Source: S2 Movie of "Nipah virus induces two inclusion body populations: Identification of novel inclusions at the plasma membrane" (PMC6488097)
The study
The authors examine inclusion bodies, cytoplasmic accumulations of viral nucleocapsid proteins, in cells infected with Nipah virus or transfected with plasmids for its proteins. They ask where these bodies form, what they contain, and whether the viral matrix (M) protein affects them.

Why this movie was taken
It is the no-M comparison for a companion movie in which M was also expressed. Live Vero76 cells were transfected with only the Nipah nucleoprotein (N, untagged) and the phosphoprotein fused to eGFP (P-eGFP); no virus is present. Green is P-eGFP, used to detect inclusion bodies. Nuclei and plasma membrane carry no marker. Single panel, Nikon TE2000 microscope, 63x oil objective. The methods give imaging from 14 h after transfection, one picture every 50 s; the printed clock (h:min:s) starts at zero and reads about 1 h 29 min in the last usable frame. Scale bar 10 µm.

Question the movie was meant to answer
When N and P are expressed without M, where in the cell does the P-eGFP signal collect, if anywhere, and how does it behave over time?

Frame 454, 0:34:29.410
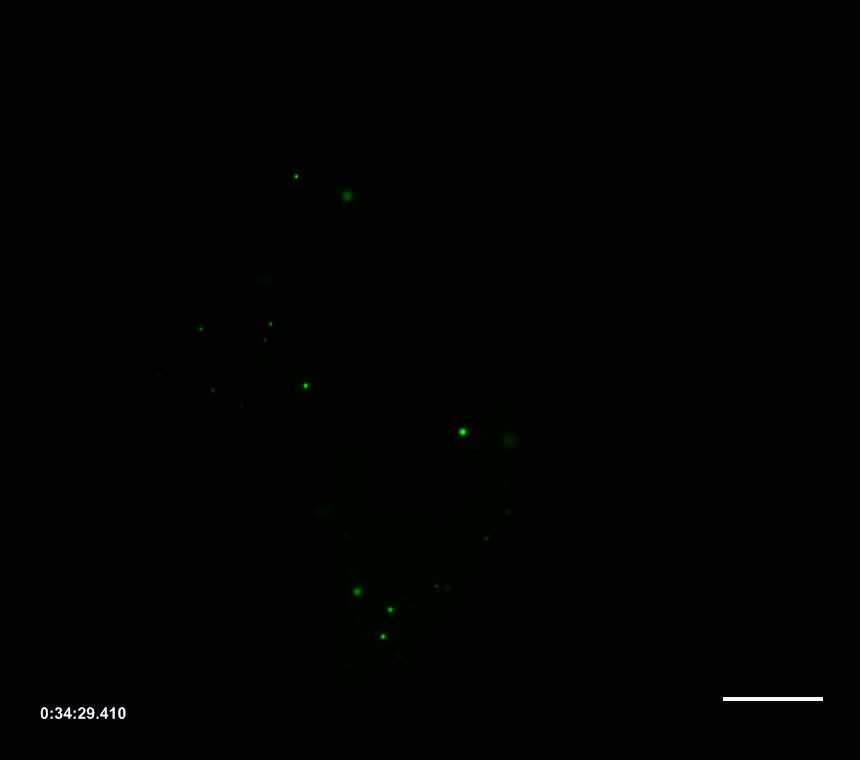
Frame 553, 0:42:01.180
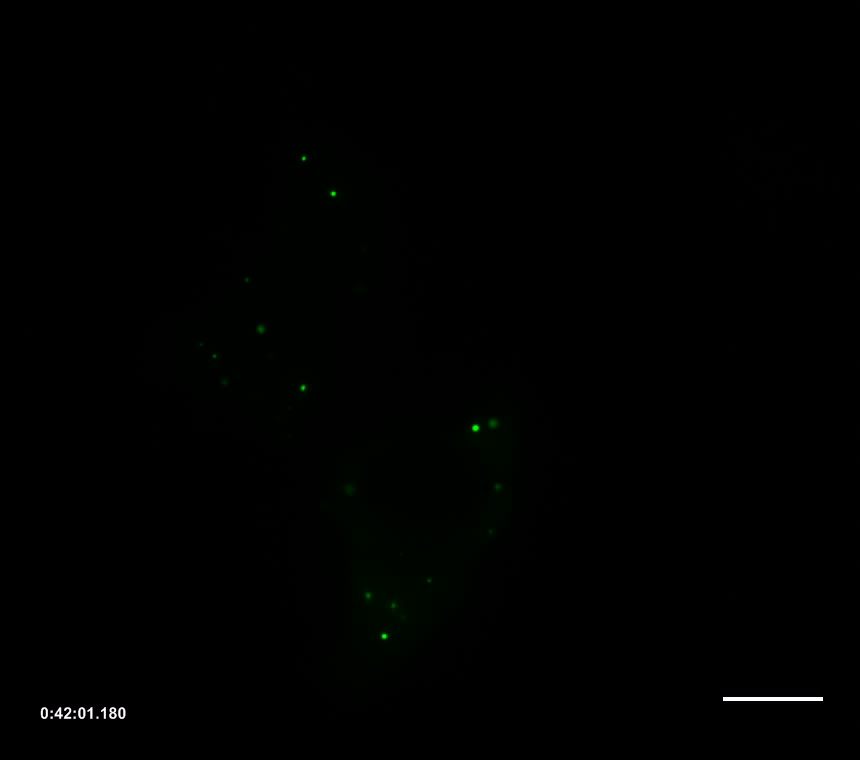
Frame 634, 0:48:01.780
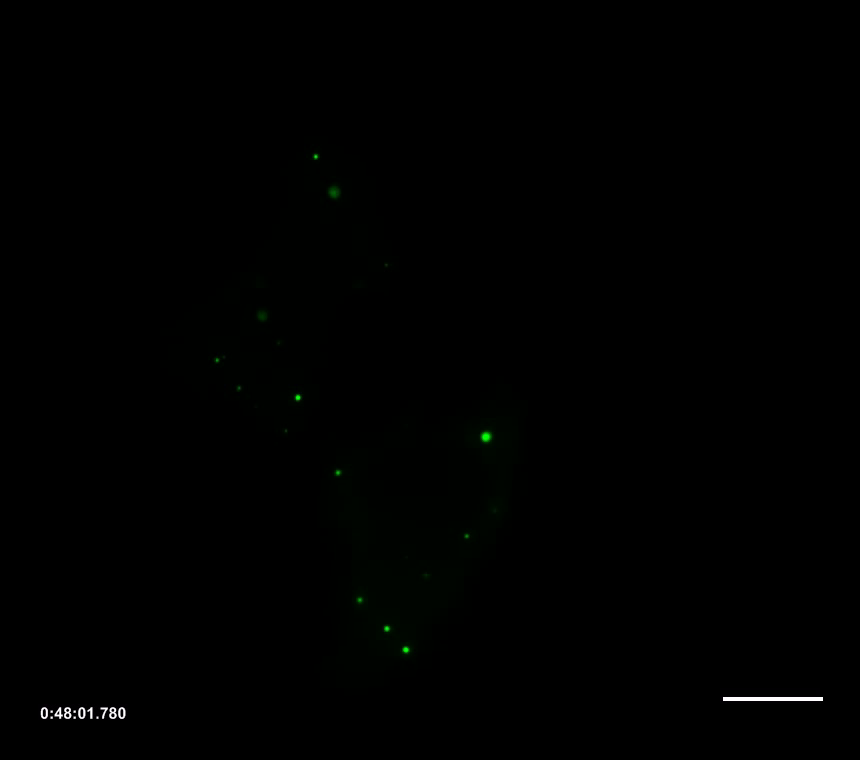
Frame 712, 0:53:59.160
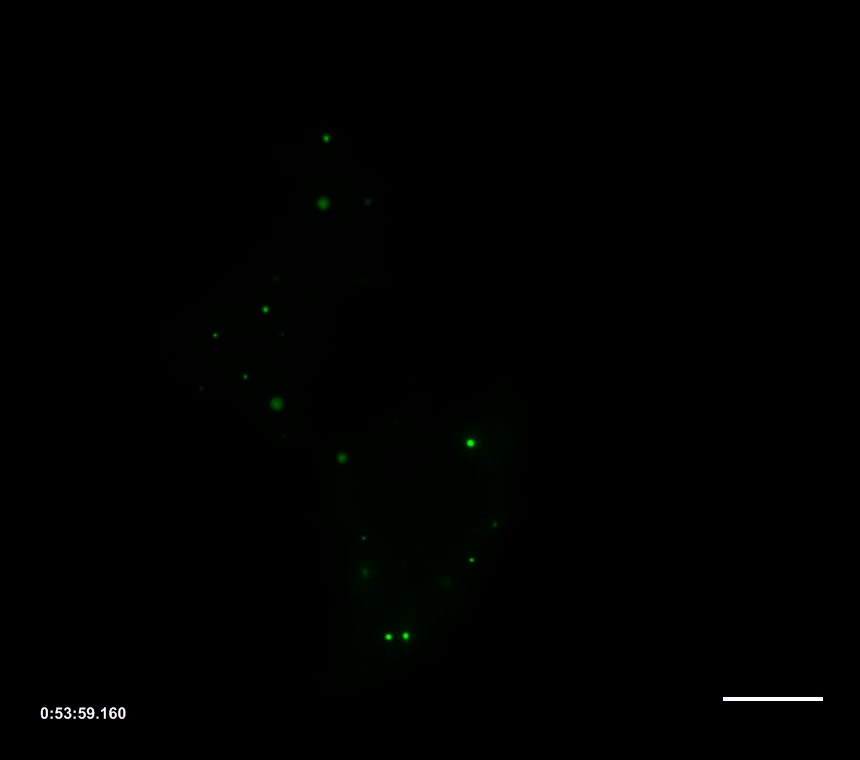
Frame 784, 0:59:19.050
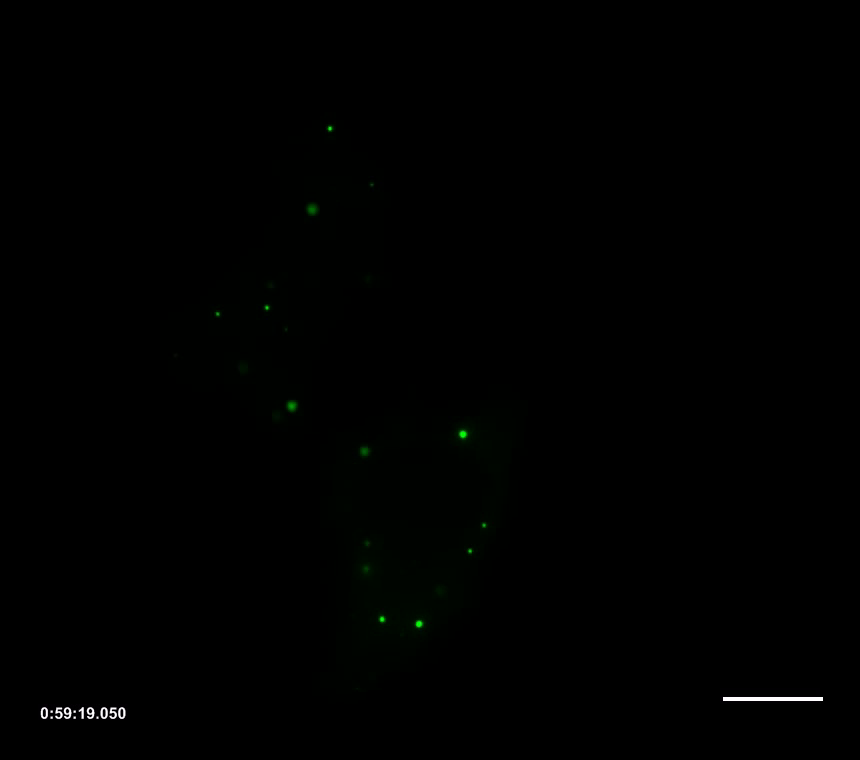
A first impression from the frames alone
Bright N–P bodies may lose fusion competence with age. Seen: the probable mergers between well-visible bodies fall in the first half (about 3:45, 31:29, 39:00 and 43:30). After that, close encounters between bright bodies fail or stay unresolved, and the later probable mergers involve at least one faint punctum (about 1:12 in the neighbour, about 1:22–1:26 in the lower cytoplasm). Known: many protein condensates become more viscous or gel-like over time, and N can assemble into filaments. Inference: N–P bodies may mature from easily fusing droplets into bodies with stiff or ordered surfaces while still absorbing small, young ones. Few events, a single focal plane and pictures about 45 s apart leave chance and depth as alternatives.

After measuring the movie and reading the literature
Viral droplets losing fusion with age: not shown
Bright Nipah N–P bodies fuse early in this movie and one late pair repeatedly meets without fusing, but the apparent age effect rests on one late pair plus one lobed body seen in a single focal plane, and in the sister movie two long-lived bodies do fuse at about 83 minutes.

Nipah N and P, expressed without matrix protein, collect into mobile spherical bodies. Do these stop fusing as they age? The decisive tests (3D contact, known body age, FRAP) cannot be run on this single-plane movie, and automated encounter counting proved unreliable, so outcomes are scored by eye in two S2 cells and one S1 cell.

The early fusions are real. At the nuclear flank a body absorbs a neighbour at about 31 and again at 43.5 min; each product carries roughly the summed fluorescence and rounds within one or two pictures. The neighbouring cell has another near 4 min.

The late failure is also real, in projection. At 1:01-1:02 the two lowest bodies come within 0.43-0.46 µm, then separate with the smaller one's fluorescence unchanged. They stay close to the end, often at different focus. A neighbour body is resolved as a turning doublet in about half of the last 16 pictures and looks single in the others.

The step to lost fusion competence is not supported. All 16 late detections of bright bodies within 1.5 µm belong to one pair. An early in-focus approach, missed by the first reader, also fails at about 0:42:45. In the sister movie an early overlap separates, whereas at 1:23 two bodies followed for about 20 and 38 min merge, 6.1k becoming 5.3-6.4k. That cell also expresses M, so it is not a replicate. Pooled, 4 of 8 early and 1 of 5 late encounters fuse (p = 0.56); the most favourable scoring of this movie gives p = 0.10.

Evidence against my reading: the pooled rates still lean downwards, no bright-bright merger follows 46 min in S2, and fixed Vero76 cells at 24 h contain lobed or elongated N–P bodies (Fig 7, S10), though Huh-7 bodies are round (S6, S11). A modest decline is therefore not excluded.

I conclude that fusion is occasional throughout, with chance, depth and possibly cytoskeletal caging behind the failures; these causes are inferred. The paper says the bodies readily fuse and, in what I read, does not discuss ageing. Hardening is already described for measles bodies and aged rabies P droplets, Nipah N–P bodies show rapid FRAP, and the cytoskeleton modulates HPIV3 body fusion. Even if true, this would be a new case of a known kind.

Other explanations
1. Depth: projected overlap without contact. For: different focus in many late approaches. Against: at frames 821-831 both lower bodies look sharp at 0.43-0.46 µm, so close approach is likely though not proven. ~60% that it explains most late failures.

2. Age-related stiffening (first reader). For: S2 sequence, lobed body, non-round fixed bodies at 24 h, measles and rabies precedents. Against: 1 early in-focus failure in S2 and 2 in S1, 1 late S1 fusion of bodies followed for 20 min or more, round bodies in Huh-7 at 24 h, no age measured. ~12%.

3. Size rather than age. The lower pair grows (sum ~16k to ~22-30k), so age and size are confounded. Against: a bright body fuses with a 4.8k partner at 0:43:30. ~10%, overlapping with 2.

4. Cytoskeletal tethering or caging. For: the lower pair stays ~1-2.6 µm apart for ~25 min; vimentin and tubulin acetylation alter HPIV3 body fusion. Fig 7B shows a body beside vimentin fibres, but the paper reports no vimentin rearrangement. No marker in the movie. ~25% as a contributor.

5. Technical (duplicates, bleaching). Against: no repeated pictures and bodies brighten. Saturation limits flux but does not create the separations. <5%.

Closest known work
NEAREST: PMC7835873 (review, opened). Large measles inclusion bodies show slower, incomplete FRAP exchange indicating a gel-like state, and maturation is proposed as a possible general feature. Same idea; different virus, infected cells, FRAP. What would be left as new is only the Nipah N+P case read out as failed coalescence, which is not shown here.
- PMC9767369 (opened): rabies P droplets under 1 h old recover in FRAP, those over 3 h hardly do; measles factories said to harden with ageing. Purified system.
- PMC12711151 (opened): Nipah N+P bodies in Vero cells show rapid FRAP of P, bodies with M low fluidity. Same proteins; no age comparison in the passages read.
- PMC9524669 (opened): HPIV3 body fusion inhibited by vimentin through reduced tubulin acetylation.
- PMC11392044 (opened): PIV5 bodies become fewer and larger from 12 to 24 h, presumed fusion.
- PMC6488097 (source, opened): fusion, not its loss.
- PMC5498545 (abstract only): Negri bodies are liquid and fuse.

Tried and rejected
- Automated encounter counting: rejected, one body is often split in two by saturation or blur.
- Spot proximity alone as contact: rejected, blurred and sharp spots overlap.
- Right-side pair as a failed contact: rejected, blurred or too far apart.
- ~1:12 neighbour event as a certain merger: two faint puncta at frame 951, one at 961; too faint for flux.
- S1 frames 491-501 as an early merger: rejected, three bodies can still be followed and the flux does not rise (5.0k at 481, 5.3k at 511).
- S1 frames 71-81 (2.5k + 1.6k become 3.5k) and 131-141 (1.8k + 1.5k become 2.7k): only probable early mergers, flux falls short. The second surfaced after the 4-of-8 count was made and is not in it; adding it would raise the early rate slightly, against my reading.
- Proving the S1 bodies contain no M: not possible, red scales with green and may be bleed-through.
- My crop cut the lobed body; corrected in a check.

